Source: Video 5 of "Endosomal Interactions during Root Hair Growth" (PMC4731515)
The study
The authors film fluorescently tagged early and late endosomes in living Arabidopsis thaliana root hairs, which are tubular outgrowths of root epidermal cells that elongate at their tips. They use fast spinning disc microscopy and particle tracking to describe where endosomes are and how they move.

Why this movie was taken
It follows late endosomes with a second marker, alongside movies made with another late endosome marker (GFP-2xFYVE). The seedlings express YFP-RabF2a, a Rab-GTPase found mainly on late endosomes; bright spots on the dark background are the YFP signal, shown in grey. Single panel, strongly magnified. The printed clock runs from 0.000 to 27.510 s over 211 frames, about 0.13 s apart. Scale bar 1 µm. No drug or other treatment is mentioned. The growth stage, the position within the root hair, and whether the view was re-centred on a spot are not stated for this movie.

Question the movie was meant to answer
How do individual late endosomes carrying this marker move over time, and how do their positions relate to those of their neighbours?

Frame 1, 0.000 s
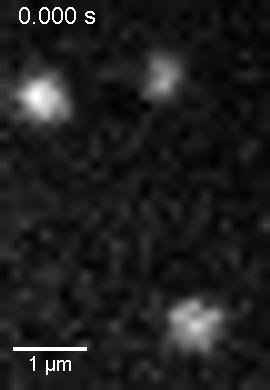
Late endosomes, which in plants are multivesicular bodies, carry cargo from the trans-Golgi network and plasma membrane toward the vacuole, and in a root hair they do so inside a cytoplasm that is constantly stirred. RabF2a, a Rab5-type GTPase, sits on their membrane when GTP-bound and recruits effectors for tethering and fusion, so each YFP-RabF2a spot reports a membrane carrying this Rab. Other work in root hairs shows that myosins on actin filaments drive most long-range organelle transport, with streaming adding bulk flow; between runs, endosomes jiggle or pause. The movie asks how these modes alternate in single endosomes and whether neighbours move independently or stay together.

At the start, three RabF2a compartments lie well apart: two are about 1.7 µm from each other, and the third is over 3 µm from both. The cytosol between them is dark, so most detectable YFP-RabF2a is on membranes. One of the upper pair is the brightest, perhaps because it carries more Rab or lies nearer the focal plane. Each spot spans roughly 0.5–0.8 µm, but blur enlarges it, and the lobed outline of the lowest could be noise, or two or more endosomes too close to resolve. One frame cannot show whether any is moving.

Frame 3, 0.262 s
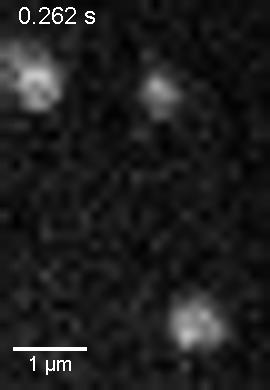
The late endosomes are jiggling locally, and not in step. Of the upper pair, the right-hand compartment shifts about 0.2 µm toward the lowest one, while its brighter neighbour shifts slightly less, roughly the opposite way; the lowest barely moves. Opposed shifts argue against shared streaming or stage drift as the main cause. Steps this small, only modestly larger than the position error for such noisy spots, fit constrained thermal motion in a crowded cytoplasm or brief tugs by actomyosin, and cannot yet separate the two.

The brightest endosome loses its intense peak within 0.13 s, probably by moving slightly in depth or through signal noise, since Rab release from the membrane would be unlikely to dim it so fast. By 0.262 s a fainter patch of YFP-RabF2a adjoins it on the side away from the others, possibly another late endosome arriving. The lowest spot's lobes rearrange every frame, so noise now explains them better than stable substructure.

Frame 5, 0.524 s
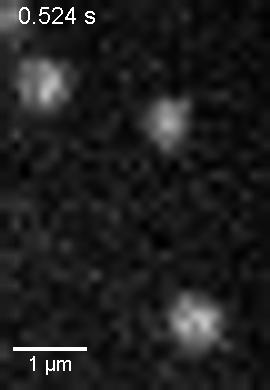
The right-hand upper late endosome now makes what looks like a directed run, so its earlier shift, which I called jiggling, was probably the start of it. It keeps heading toward the lowest compartment, covering about 0.4 µm in 0.26 s (roughly 1.6 µm/s), with the later step the longer. Continued displacement in one direction favours active transport over confined diffusion. Myosin XI on actin is the likely motor, as such speeds are known for plant myosins, but local streaming could also carry it.

The lowest endosome stays put and the left-hand one shifts only about 0.1 µm, so a field-wide drift cannot explain the run. The faint YFP-RabF2a patch beside the left-hand endosome separates and moves away in nearly the opposite direction, reaching the edge of view. It was probably another late endosome passing close by, with no sign of lasting attachment or fusion. Neighbours are thus moving independently, perhaps on different actin tracks.

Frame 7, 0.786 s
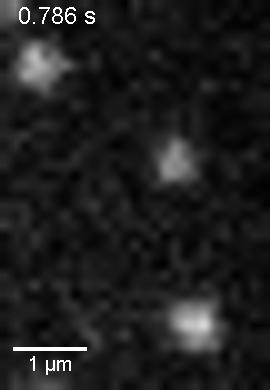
The right-hand late endosome extends its run, covering another 0.5 µm or so in 0.26 s (about 2 µm/s) toward the lowest one, which again stays put. Two further steps in nearly the same direction strengthen the case for active transport over confined diffusion. The gap to the lowest endosome falls from about 2.7 to 2.2 µm, still far too wide for contact. The runner also dims and looks smaller, probably because its path tilts out of focus.

The left-hand late endosome, so far only jiggling, now moves about 0.25 µm the opposite way in two similar steps, near 1 µm/s. It heads roughly toward the RabF2a patch that left it earlier and now lingers at the edge of view. The upper pair thus separates from about 1.8 to 2.2 µm. Opposed motion beside a stationary endosome rules out one uniform stream; oppositely oriented actin tracks would explain it, though so could neighbouring counter-flows.

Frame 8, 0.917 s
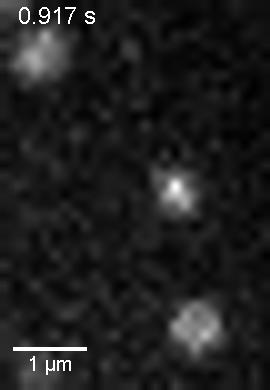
The right-hand late endosome is still on its run and may be speeding up, which fits sustained pulling along one track. It covers about 0.4 µm in this single 0.13 s step (roughly 3 µm/s, against about 2 µm/s before), still heading toward the lowest endosome, though position error makes one step a weak measure of acceleration. Such speeds are within the range reported for plant myosin XI, but fast local streaming could also produce them.

The runner's YFP-RabF2a signal recovers to a sharp peak, so its earlier dimming was probably defocus or noise rather than Rab leaving the membrane.

The lowest endosome still holds its place, perhaps tethered or off any active track, as the gap shrinks to about 1.8 µm. Its momentary ring-like look is no firmer than its earlier lobes. The left-hand endosome drifts only about 0.1 µm further away, so most of the upper pair's widening, to about 2.6 µm, comes from the runner.

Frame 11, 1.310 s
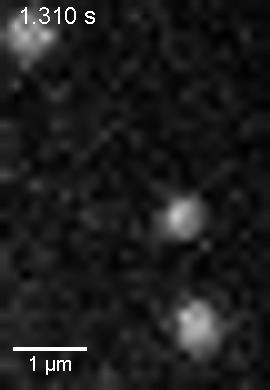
The right-hand late endosome breaks its run and then resumes it, so transport here looks intermittent. Two steps shrink to under 0.1 µm each, close to position error, then one of about 0.2 µm (roughly 1.7 µm/s) follows in nearly the same direction. The acceleration I suggested earlier was not sustained. A brief motor detachment, an obstacle, or a switch between actin filaments could cause the hesitation; uneven streaming could too. The lowest endosome stays put, now about 1.5 µm away, still without contact.

The left-hand endosome keeps moving away, about 0.3 µm at 0.8 µm/s, widening the upper pair to about 3.2 µm. A faint YFP-RabF2a patch, probably another late endosome slightly out of focus, crosses the lower left corner and leaves view at roughly 3–4 µm/s, heading broadly the same way as the left-hand endosome. The shared heading at different speeds hints at a common transport lane on that side, opposite to the runner's, driven by motors or flow.

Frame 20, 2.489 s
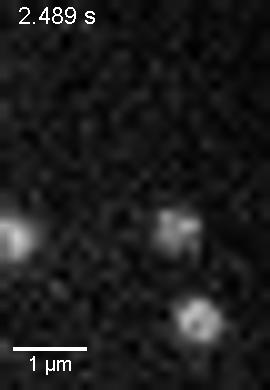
The right-hand late endosome has switched from directed transport to a pause. Over nearly 1.2 s it wanders back and forth by about 0.1–0.2 µm per step, ending only about 0.2 µm from where it began, so the step I called a resumption was more likely the end of its run. Motor detachment or tethering in the actin mesh could explain this. It now sits about 1.2 µm from the still-stationary lowest endosome, without contact. Its YFP-RabF2a signal dips and partly recovers, probably through motion in depth.

Meanwhile, another RabF2a compartment enters from the lower left and travels about 2 µm in 0.9 s, averaging roughly 2 µm/s with slower and faster stretches, to the left edge. It broadly follows the heading of the upper-left endosome, which has now left view. This strengthens the idea of a shared lane there. Two nearly parked endosomes about 2 µm away show that any streaming must be local; myosin on actin bundles would also fit.

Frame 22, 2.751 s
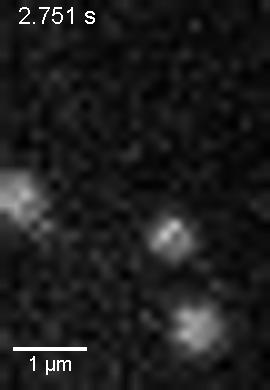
The late endosome at the left edge keeps travelling while its two neighbours stay paused, so transport and arrest still coexist within about 2 µm. Rather than leaving, it turns along the edge of view and covers roughly 0.6 µm in 0.26 s (about 2 µm/s), much as before. Such a bend fits a curved actin bundle or curving local flow. Because the edge cuts it off, this path is approximate, and a second endosome replacing it cannot be excluded. Its smeared outline and faint tail of YFP-RabF2a could be movement during exposure, noise or another close compartment, so they are not evidence of tubulation.

The former runner and the lowest endosome each shift about 0.1–0.15 µm in similar directions, leaving their gap near 1.2 µm. These shifts are close to position error, but if real they would suggest a small shared displacement of cytoplasm or sample, and they give no evidence of tethering between the two. The runner's dip and recovery in signal again fits focus or noise.

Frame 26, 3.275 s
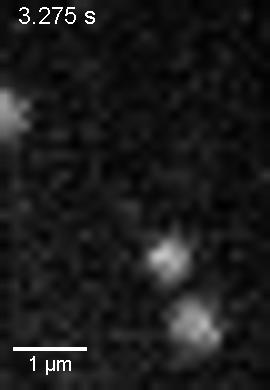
The paused late endosome begins to close in on its stationary neighbour, so its arrest may be ending. It holds still, creeps by under 0.1 µm per step, then shifts nearly 0.2 µm in the last 0.13 s (about 1.3 µm/s), while the lowest endosome moves less than 0.1 µm overall. Their gap falls from about 1.25 to 0.95 µm, with dark cytosol still between them and no contact. The build-up in one direction suggests re-engagement with a motor or an actin track, but a single larger step could still be a tug within its confinement. Because only one of the pair moves, this approach is not the shared displacement I considered earlier.

The endosome at the left edge keeps to its heading, covering about 1.1 µm in 0.52 s (roughly 2 µm/s on average). Its steps are uneven, near 1 µm/s at first and peaking near 4 µm/s, although clipping at the edge makes these values approximate. Stop-and-go pulling by myosin or uneven local flow would both fit.

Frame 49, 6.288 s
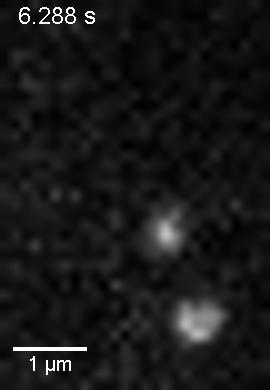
The two late endosomes stay close neighbours without fusing or remaining locked together, then the upper one, the former runner, backs away. It first edges nearer, to about 0.8 µm, where their blurred YFP-RabF2a outlines nearly touch but two peaks remain. For the next 2 s it wanders by 0.1–0.2 µm while the lower endosome hardly moves, and their gap varies between about 0.85 and 1.05 µm. The approach I read as possible motor re-engagement was therefore not sustained, and confined motion fits better.

In the last half second the upper endosome shifts about 0.4 µm, roughly back the way it came, opening the gap to nearly 1.3 µm. Averaging 0.8 µm/s, this exceeds its recent jiggle and may be a myosin tug or the start of a reverse run, though local flow is possible. Separation without the partner following argues against a rigid tether; transient weak contact or mere crowding remains possible. The endosome at the left edge has left view by 3.799 s.

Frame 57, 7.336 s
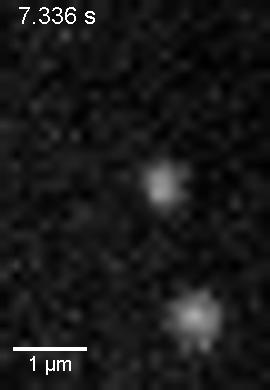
The upper late endosome turns its backing away into a sustained return, so the 0.4 µm shift I noted earlier was probably the start of a reverse run rather than an isolated tug. It retreats another 0.7 µm or so in 1.05 s, roughly back along its approach, in uneven steps: nearly still at first and again around 6.8 s, then about 0.2 µm in the last 0.13 s (near 1.5 µm/s). Averaging about 0.65 µm/s, it is much slower than its earlier approach. Persistence without backtracking now outweighs confined jiggling. Because plant myosin XI studied so far walks one way along actin, reversal by motor would probably need an oppositely oriented filament; local backflow or recoil of the actin mesh could also explain it.

The lowest endosome shifts under 0.1 µm, so their gap reopens from about 1.25 to 1.8 µm. Their close proximity for several seconds therefore left no visible lasting link.

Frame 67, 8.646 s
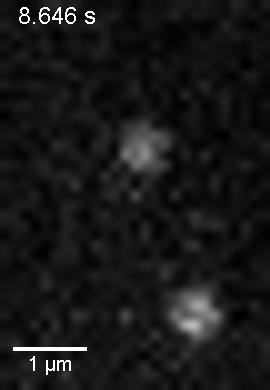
The upper late endosome keeps retreating from its neighbour, alternating pauses with transport. It pauses for about 0.4 s, shifting by roughly 0.1 µm or less. It then moves away about 0.65 µm between 7.729 and 8.384 s at a fairly even 1 µm/s, before hesitating again. Similar displacements in one direction fit motor pulling along a filament better than confined diffusion. The passive recoil I suggested earlier now looks less likely, since recoil should slow with time rather than restart after a pause, though local backflow remains possible.

The lowest endosome moves less than 0.1 µm while the gap widens from about 1.8 to 2.4 µm, so neither shared flow nor a rigid link governs the pair. The mover's YFP-RabF2a signal fades and broadens once it sets off, whereas its neighbour stays bright. Bleaching common to both is thus unlikely, and its path probably tilts out of focus; loss of Rab cannot be strictly excluded.

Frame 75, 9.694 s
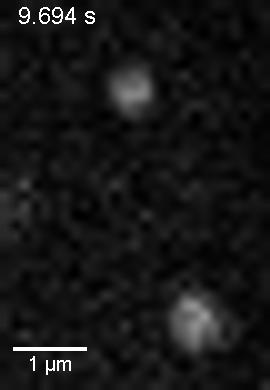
The upper late endosome pauses again, then makes the fastest stretch of its retreat, so it still alternates arrest and transport. After a shift of nearly 0.2 µm it stays almost still for about 0.4 s, then covers roughly 0.6 µm from 9.170 to 9.563 s (about 1.6 µm/s) before stopping. That speed approaches its original run, so the return is not inherently slow; its low average came mostly from pauses and slower steps. Repeated myosin engagement on an oppositely oriented filament would explain this, though pulses of local flow remain possible. Its brief elongation along the path probably reflects motion during exposure.

The lowest endosome moves less than 0.1 µm, and the gap widens from about 2.4 to 3.2 µm, similar to their initial separation: a close encounter with no lasting association.

A faint YFP-RabF2a patch reaches the left edge from below, and a fainter one appears farther along there at 9.694 s. If they are one late endosome, it travels at roughly 4–5 µm/s, modestly supporting the proposed lane.

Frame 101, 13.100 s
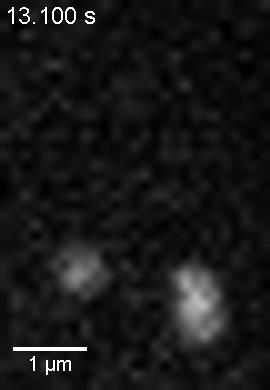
The upper late endosome reverses again and returns to its stationary neighbour, so it shuttles back and forth over the same few micrometres. After pausing for about 1.7 s, it covers roughly 1 µm in 0.52 s (about 2 µm/s), then a similar distance at about 1.6 µm/s. Such long, directed travel again fits myosin pulling. Its outward and inward paths run side by side, mostly 0.1–0.3 µm apart, and its first run lay a little farther over still. Actin within one root hair bundle is reported to have uniform polarity (PMC3953408), so a change to a separate bundle or strand of opposite polarity is more likely than turning round within one bundle; local flow that reverses remains possible. Its YFP-RabF2a signal dims before departure, probably from defocus.

The gap falls from about 3.1 to 1.1 µm by 12.576 s, and by 13.100 s the two form one elongated signal about 1.1 µm long. They are now closer than in their first encounter, so my earlier reading of no lasting association needs revisiting. Overlap at this resolution could mean contact, tethering or stacking in depth, and does not show fusion.

Another late endosome enters from the lower left, comes within about 1.3 µm of the stationary one, then moves off at roughly 1.4 µm/s, opposite to the returning endosome. This again supports opposed transport.

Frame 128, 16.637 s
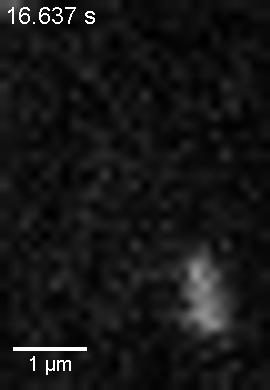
The two late endosomes now stay paired for at least 3.5 s, so the returning endosome has exchanged long-range shuttling for a lasting close association. Their merged YFP-RabF2a signal stays about 1.1 µm long and drifts only about 0.2 µm overall, but its tilt swings back and forth by roughly 25°, so the two seem to shift around each other rather than being rigidly locked. Constant length and a small joint shift favour loose tethering or shared confinement in the actin mesh over a chance pass. RabF2a effectors can tether membranes, but nothing here shows that they do so. The signal never rounds up into one spot, which argues against completed fusion. The two sharp points at its lower end at 15.982 s are probably noise.

Meanwhile, the third late endosome travels away from the pair, covering nearly 4 µm by 15.458 s, when it reaches the upper-left edge. Its pace is uneven: mostly 1–2 µm/s, then a burst of about 3–4 µm/s from 14.148 to 14.541 s, during which it dims, and then about 1 µm/s. Such bursts fit changing myosin engagement on actin, though uneven streaming would look similar, and the parked pair shows that any such flow does not extend to them. A signal reappearing at that corner at 16.637 s could be the same endosome or another.

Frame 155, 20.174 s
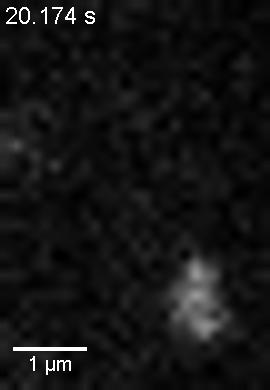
The paired late endosomes remain parked together, extending their close association to about 7 s, longer than their first encounter and with no directed run by either partner. Their joint YFP-RabF2a signal stays about 1.1 µm long and shifts only about 0.1 µm overall. Its tilt and internal peaks fluctuate without a lasting trend, so there is no sustained rotation, separation or rounding into one compartment. Persistence strengthens the case for tethering or shared confinement in the actin mesh over a chance pass, but cannot tell these apart. Two organelles held in the same quiet pocket of cytoplasm would look the same, and fusion is still not shown.

Traffic past them continues sparsely. A RabF2a compartment lingers at the upper-left corner until about 17.2 s, so the left side hosts pauses as well as runs. After a quiet gap, a faint and blurred late endosome, probably out of focus, appears on the left at 19.781 s and moves along that edge, covering about 1 µm by 20.174 s (roughly 2–3 µm/s). It heads the same way as the earlier traffic there, which adds modest support for a shared lane.

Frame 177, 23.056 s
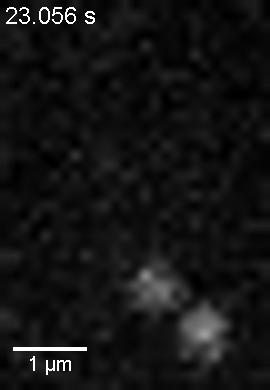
The paired late endosomes have not fused. From about 20.4 s their merged YFP-RabF2a signal resolves into two compartments about 0.65–0.7 µm apart, clearly separate at 20.698 s, so completed fusion over the preceding 7 s is ruled out, though they still stay close neighbours. Their spacing widens to about 1.1 µm at 21.615 s, as they shift in opposite directions, then returns to about 0.9 µm. The upper endosome next moves about 0.35 µm sideways around its partner by 23.056 s with the spacing almost unchanged, while the lower one wanders by 0.1–0.2 µm.

Separation followed by return, with no directed run, argues against rigid attachment. A flexible tether would explain it, but so would a shared cage of actin and crowded cytoplasm. Ring-like outlines come and go, so they are probably noise.

The faint RabF2a endosome at the left edge moves another 1.1 µm or so in 0.52 s (roughly 2 µm/s) and is gone by 21.091 s, again fitting the proposed lane.

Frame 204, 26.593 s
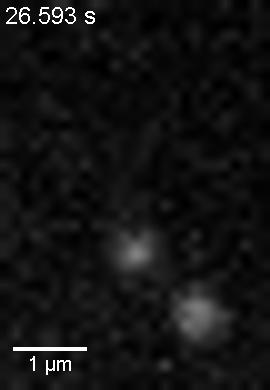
The two late endosomes appear to begin parting after more than 12 s as close neighbours. At first they still jostle: their spacing varies between about 0.65 and 1.0 µm, and the upper one swings partly around its partner and back while two YFP-RabF2a peaks persist. They sit at their closest, about 0.65 µm, from 25.414 to 25.807 s. Then the upper endosome moves away, covering about 0.55 µm in 0.8 s (roughly 0.7 µm/s, in uneven steps), while the lower one shifts less than 0.1 µm. The gap reaches about 1.2 µm, slightly beyond the widest spacing since they met.

The association therefore looks reversible, with neither fusion nor a short, rigid link. Any tether must have stretched or let go, although escape from a shared cage of actin and cytoplasm would look the same. The slow departure could be a weak myosin pull or a larger excursion within loose confinement. The faint bridge between them at 24.235 s is probably overlapping blur or noise rather than a membrane tubule, as is the lower endosome's momentary ring.

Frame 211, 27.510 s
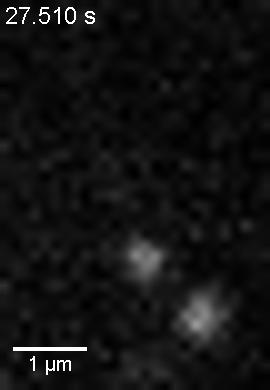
The upper late endosome stops moving steadily away and stays near its partner, so my note that the pair begins to part was premature. It shifts about 0.15 µm back in the first 0.13 s, then wanders by roughly 0.1 µm per step. The lower endosome holds its place, and their gap falls to about 1.05 µm, reopens to nearly 1.3 µm at 27.118 s, their widest since they met, and closes again to about 1.1 µm. Going out and back within a second fits a larger excursion in loose confinement better than a myosin-driven departure. A flexible tether or a shared cage of actin and cytoplasm would still look alike, and the two distinct YFP-RabF2a peaks show they remain unfused. The changing tails and rings are probably noise.

Over the whole movie, single late endosomes alternate runs of about 1–4 µm/s with pauses, and neighbours can move independently or linger close together for many seconds. Myosin on actin probably drives the runs, but without perturbing either, local streaming remains possible. Whether this pair would finally separate is left open.

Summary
Late endosomes carry cargo toward the vacuole, and YFP-RabF2a marks their membranes. Other work indicates that myosin on actin drives most long-range organelle transport in root hairs. Here, one endosome approached a nearly stationary neighbour at about 1–3 µm/s (0.3–1.3 s), paused, then crept in and wandered within about 1 µm of it until about 5.8 s. It retreated in bursts to about 3.2 µm (by 9.7 s), paused, and returned to overlap its neighbour by 13.1 s. The two remained a single elongated signal of swinging tilt until about 20.2 s, then resolved into two compartments from about 20.4 s, so they had not fused completely. They jostled 0.65–1.3 µm apart until the end, finishing at about 1.1 µm. Other endosomes crossed or left view on the left side, mostly at 1–4 µm/s with stretches up to about 5 µm/s, while the lower endosome wandered only about 0.2 µm. Transport and arrest thus coexist within a few micrometres; motors probably drive the runs, but local streaming remains possible.

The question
Partly answered. Individual RabF2a endosomes alternate directed runs, pauses and confined wandering, and can reverse (0.262–1.310, 1.310–2.489, 5.8–9.7 and 11.4–13 s). Neighbours often move independently: at 0.524–0.917 s two separate in opposed directions while a third stays put. They can also remain close, with a first encounter around 3.3–6.3 s and a second from 13.1 s to the end; 20.698 s clearly shows two compartments. The pair never travels together over micrometres, and whether its small shifts are coordinated cannot be judged from so short a sample. Other limits are few endosomes, a single focal plane, lost identity during overlap, and no perturbation of actin or myosin. If the view was re-centred on the lower endosome, its stillness would be partly artificial, although relative motions would still hold.

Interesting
First, one endosome shuttles back and forth along paths only about 0.1–0.4 µm apart. Actin within a root hair bundle is reported to have uniform polarity, while different strands can be oppositely oriented (PMC3953408), so it probably changes bundle or strand to reverse, unless local flow reverses. I am moderately confident about the side-by-side paths, less about the cause. Imaging actin together with RabF2a, then using latrunculin B or myosin XI mutants, would test it.

Second, the endosome returns to the same neighbour and stays beside it for over 14 s without completed fusion. A flexible tether, brief content exchange or a shared cytoplasmic cage are all possible. The proximity is clear, contact is not. In the companion movies of GFP-2xFYVE endosomes, one pair stays close while moving several compartment widths, and another group is reported to cluster or fuse, so such pairing may have different outcomes. Faster volumetric imaging, photoconversion of one endosome, and perturbing tethering factors such as CORVET could separate these.

Third, the lower endosome barely moves beside active traffic. It may be anchored, perhaps to actin or another membrane, or lie in quiet cytoplasm. I am fairly sure of the contrast, unless the view was re-centred, but only guessing at the anchor. Fixed landmarks, ER or tonoplast markers, and tracking of inert particles would help.

